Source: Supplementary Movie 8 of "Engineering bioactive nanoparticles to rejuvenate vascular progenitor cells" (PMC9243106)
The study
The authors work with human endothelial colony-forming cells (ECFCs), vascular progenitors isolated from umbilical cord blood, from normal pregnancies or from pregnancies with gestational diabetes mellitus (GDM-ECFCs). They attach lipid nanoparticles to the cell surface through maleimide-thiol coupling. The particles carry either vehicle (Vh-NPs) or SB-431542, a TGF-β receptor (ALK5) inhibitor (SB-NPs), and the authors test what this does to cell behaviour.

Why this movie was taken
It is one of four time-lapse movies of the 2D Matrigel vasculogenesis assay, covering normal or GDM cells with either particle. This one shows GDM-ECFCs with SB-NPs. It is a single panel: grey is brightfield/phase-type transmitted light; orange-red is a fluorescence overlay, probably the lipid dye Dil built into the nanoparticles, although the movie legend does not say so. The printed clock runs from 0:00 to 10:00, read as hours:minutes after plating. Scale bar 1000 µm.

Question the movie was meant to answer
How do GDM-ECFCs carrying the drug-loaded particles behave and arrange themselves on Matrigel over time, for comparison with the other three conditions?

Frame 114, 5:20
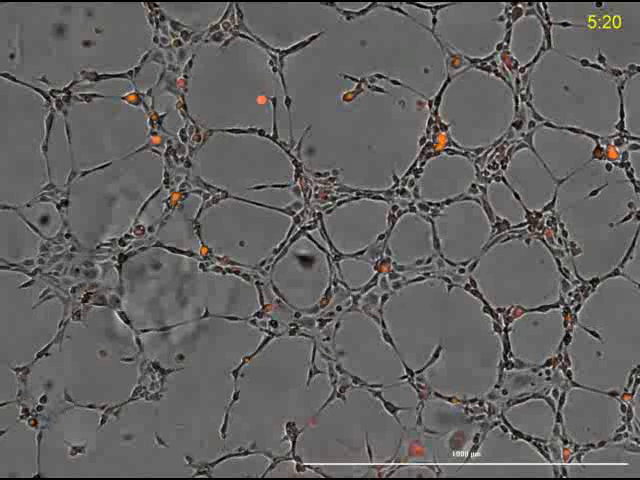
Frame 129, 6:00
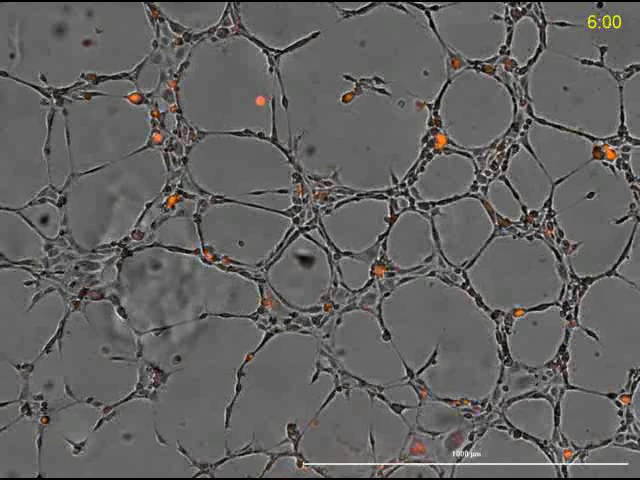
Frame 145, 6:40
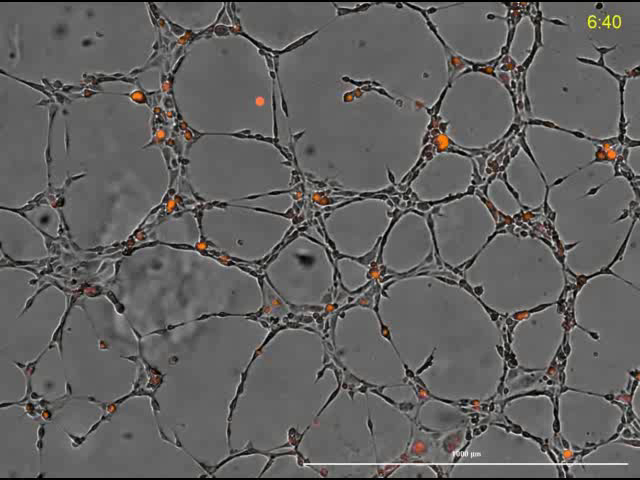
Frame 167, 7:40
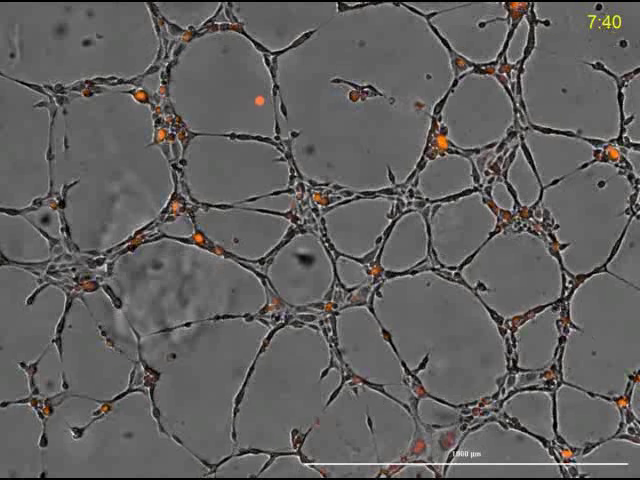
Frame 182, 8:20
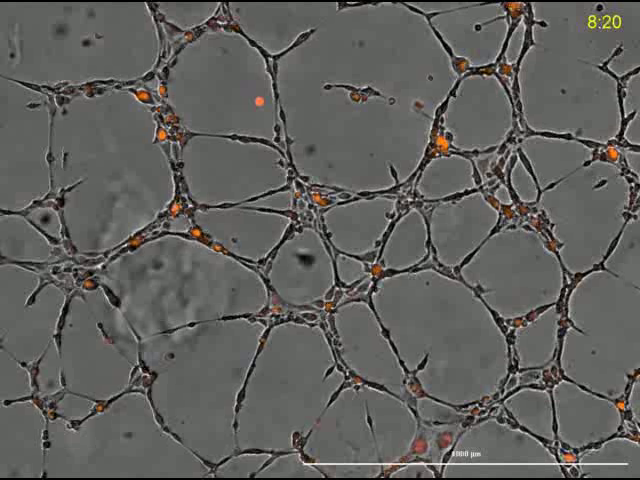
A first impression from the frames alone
Smallest meshes collapse and seal while large neighbours persist, as in coarsening of a foam. Frames: at 5:20 the left-hand node bounds a clear small triangular space. The short strand on its right side shortens steadily, the Dil-positive cell at that strand's foot is drawn up toward the node, the space is a sliver by about 8:20, and by 9:20 the three sides have become one three-way junction. The gaps in the ladder-like cord above close over the same period, and the upper-right oval appears to narrow to a slit. Large meshes stay open. Established: actomyosin tension and cell-cell adhesion can shorten and merge cords. Inference: loss is by mesh size, with network topology simplified by zipping rather than by strand rupture. This differs from the break-and-repair stressed in the notes and could explain the falling cell-covered area without cell loss. A size-dependent rule could be a more sensitive readout of ALK5 inhibition than total network length.

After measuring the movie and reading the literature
Small gaps in cell networks close, large persist
When blood-vessel-forming cells arrange themselves into a net on a gel, most of the smallest holes we could follow shrank or closed while none of the larger ones closed, with or without the drug, much as earlier models describe.

What cannot be settled comes first. No force, inhibitor or replicate data exist in these files, so the cause is untested. A foam-type rule, in which number of sides sets growth, was tested and not supported.

The named event is real. From 5:20 the triangular gap holds near 600-800 px until about 6:20, then falls to nothing by 8:40. The strand on its right shortens, a Dil-bright cell joins the node, and one junction is left. Two other small meshes close similarly. The upper-right oval narrows, but a slit is visible to 10:00, so that part was overstated.

Counting the field supports a size bias. Of 18 small meshes in this movie, 7 closed, 6 shrank, 2 grew and 3 were scored as merged; of 17 large, none closed, 4 shrank, 7 grew and 6 merged. Across the four tube-formation movies, 34 of 47 small meshes that could be followed closed, against 0 of 36 large. A small hole needs less movement to vanish, so I tested that directly: moving small-mesh rims by the amounts seen in large ones gives too few closures in every movie and at every threshold.

The limits are real. A third of meshes, 48 of 131, were lost to scored mergers, some of them segmentation leaks and some true breaks. At certain thresholds small mergers match or exceed closures. Sixteen of 36 large meshes also shrank, so large meshes persist but do not reliably grow. A second tracking method gave weaker correlations. In Movies 5 and 6 many small gaps lie inside dense sheets, where compaction is a fair alternative.

It is not a drug effect: vehicle and normal-cell movies show it too, and one field per condition cannot test rates. Nor is it purely zipping: thin strands between large spaces break, as on the left between 5:20 and 7:20.

The paper plots the result, fewer closed networks after 5 h (Fig. 5b), without, in what I read, asking which meshes go. The rule itself is in print: a simulation states that smaller lacunae shrink and disappear (PMC2528254), and a Matrigel study reports coarsening, faster growth of larger holes and myosin dependence (PMC6834294).

So this is a measured example of known network coarsening. What is new is modest: counts by starting size in ECFC networks. Following mesh fate in replicate wells, with and without ALK5 and myosin inhibition, would show whether it is useful.

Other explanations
1. Segmentation/optical halo erases small holes. It affects closure time (the oval) and counts. Not the main cause: multi-step area decline, closure visible by eye, main-movie rims -3.1 px (small) v +0.8 px (large) while cell cover fell 0.465 to 0.378. But large rims also moved in slightly in Movie 7 (-0.1 px). About 0.08.
2. Local cell density/compaction of plexus. Area effect given density 0.54-0.64 in all 4 movies; density itself has no constant sign (0.51, -0.30, -0.06, -0.46). Remains possible in the dense Movies 5 and 6, where many small 'meshes' are gaps within a sheet. About 0.14.
3. Size-blind rim movement with a floor at zero: predicted 1.0-3.8 closures per movie from large-mesh rims, or 2.2-6.6 by shuffling, at default thresholds; 6-12 seen. About 0.03.
4. Small meshes lost by wall rupture as often as by closure: 17 small merges v 34 closures at default thresholds, but parity or worse in 4 of 12 runs. Of the 3 in the main movie, by eye one is a strand break (444), one a slit that zipped (201), one unclear (376). About 0.05 as the dominant route.
5. SB-431542 as the cause: not needed, since vehicle movies do the same. One field per condition cannot test a rate difference.

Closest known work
Nearest: PMC2528254 (opened by passages). Simulated vessel networks: 'Smaller lacunae shrink and disappear, while larger lacunae subdivide'; also states that cultured networks reorganise with lacunae gradually increasing. Same size rule, in simulation. Left as new: counts of closure by starting size in ECFC movies.
PMC6834294 (opened by passages): Matrigel networks coarsen; larger holes grow faster (measured in A431); model predicts no expansion below a critical size; blebbistatin/Y27632 slow it. Differs: stresses merger by strand breakage; the passages read do not report small-hole closure.
PMC4133044 (opened by passages): simulated networks with closure and bridging of lacunae; no size rule in the passages read.
PMC2562951: lead from memory, not in the open collection. The authors' earlier KAV papers were not found.

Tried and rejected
Watershed tracking over-fragmented (38 of 58 main-movie tracks ended merge/leak) and was kept only for hourly bins. On those tracks rank correlations were weaker: main 0.42, p=0.08; Movie 7 0.32, p=0.31; Movie 5 0.35, p=0.11; only Movie 6 significant (0.62). Fates come from connected-component tracks.
Shrink/grow Fisher tests: significant in main (0.014) and Movie 6 (0.004), not in Movie 5 (0.11) or Movie 7 (0.29), because many large meshes shrink.
Area vs rim displacement at default thresholds: main 0.33 p=0.10, Movie 6 0.27 p=0.25, Movie 5 0.38 p=0.10, Movie 7 0.54 p=0.025.
Reverse tracking: 6 meshes appeared de novo (1, 1, 4, 0 for main, Movies 7, 6, 5) v 34 closures; but 10, 4, 11, 15 late meshes traced back into larger spaces, a mix of leaks and real new subdivisions I did not separate.
Side-number rule: not supported. Hourly counts overlap and are not independent.

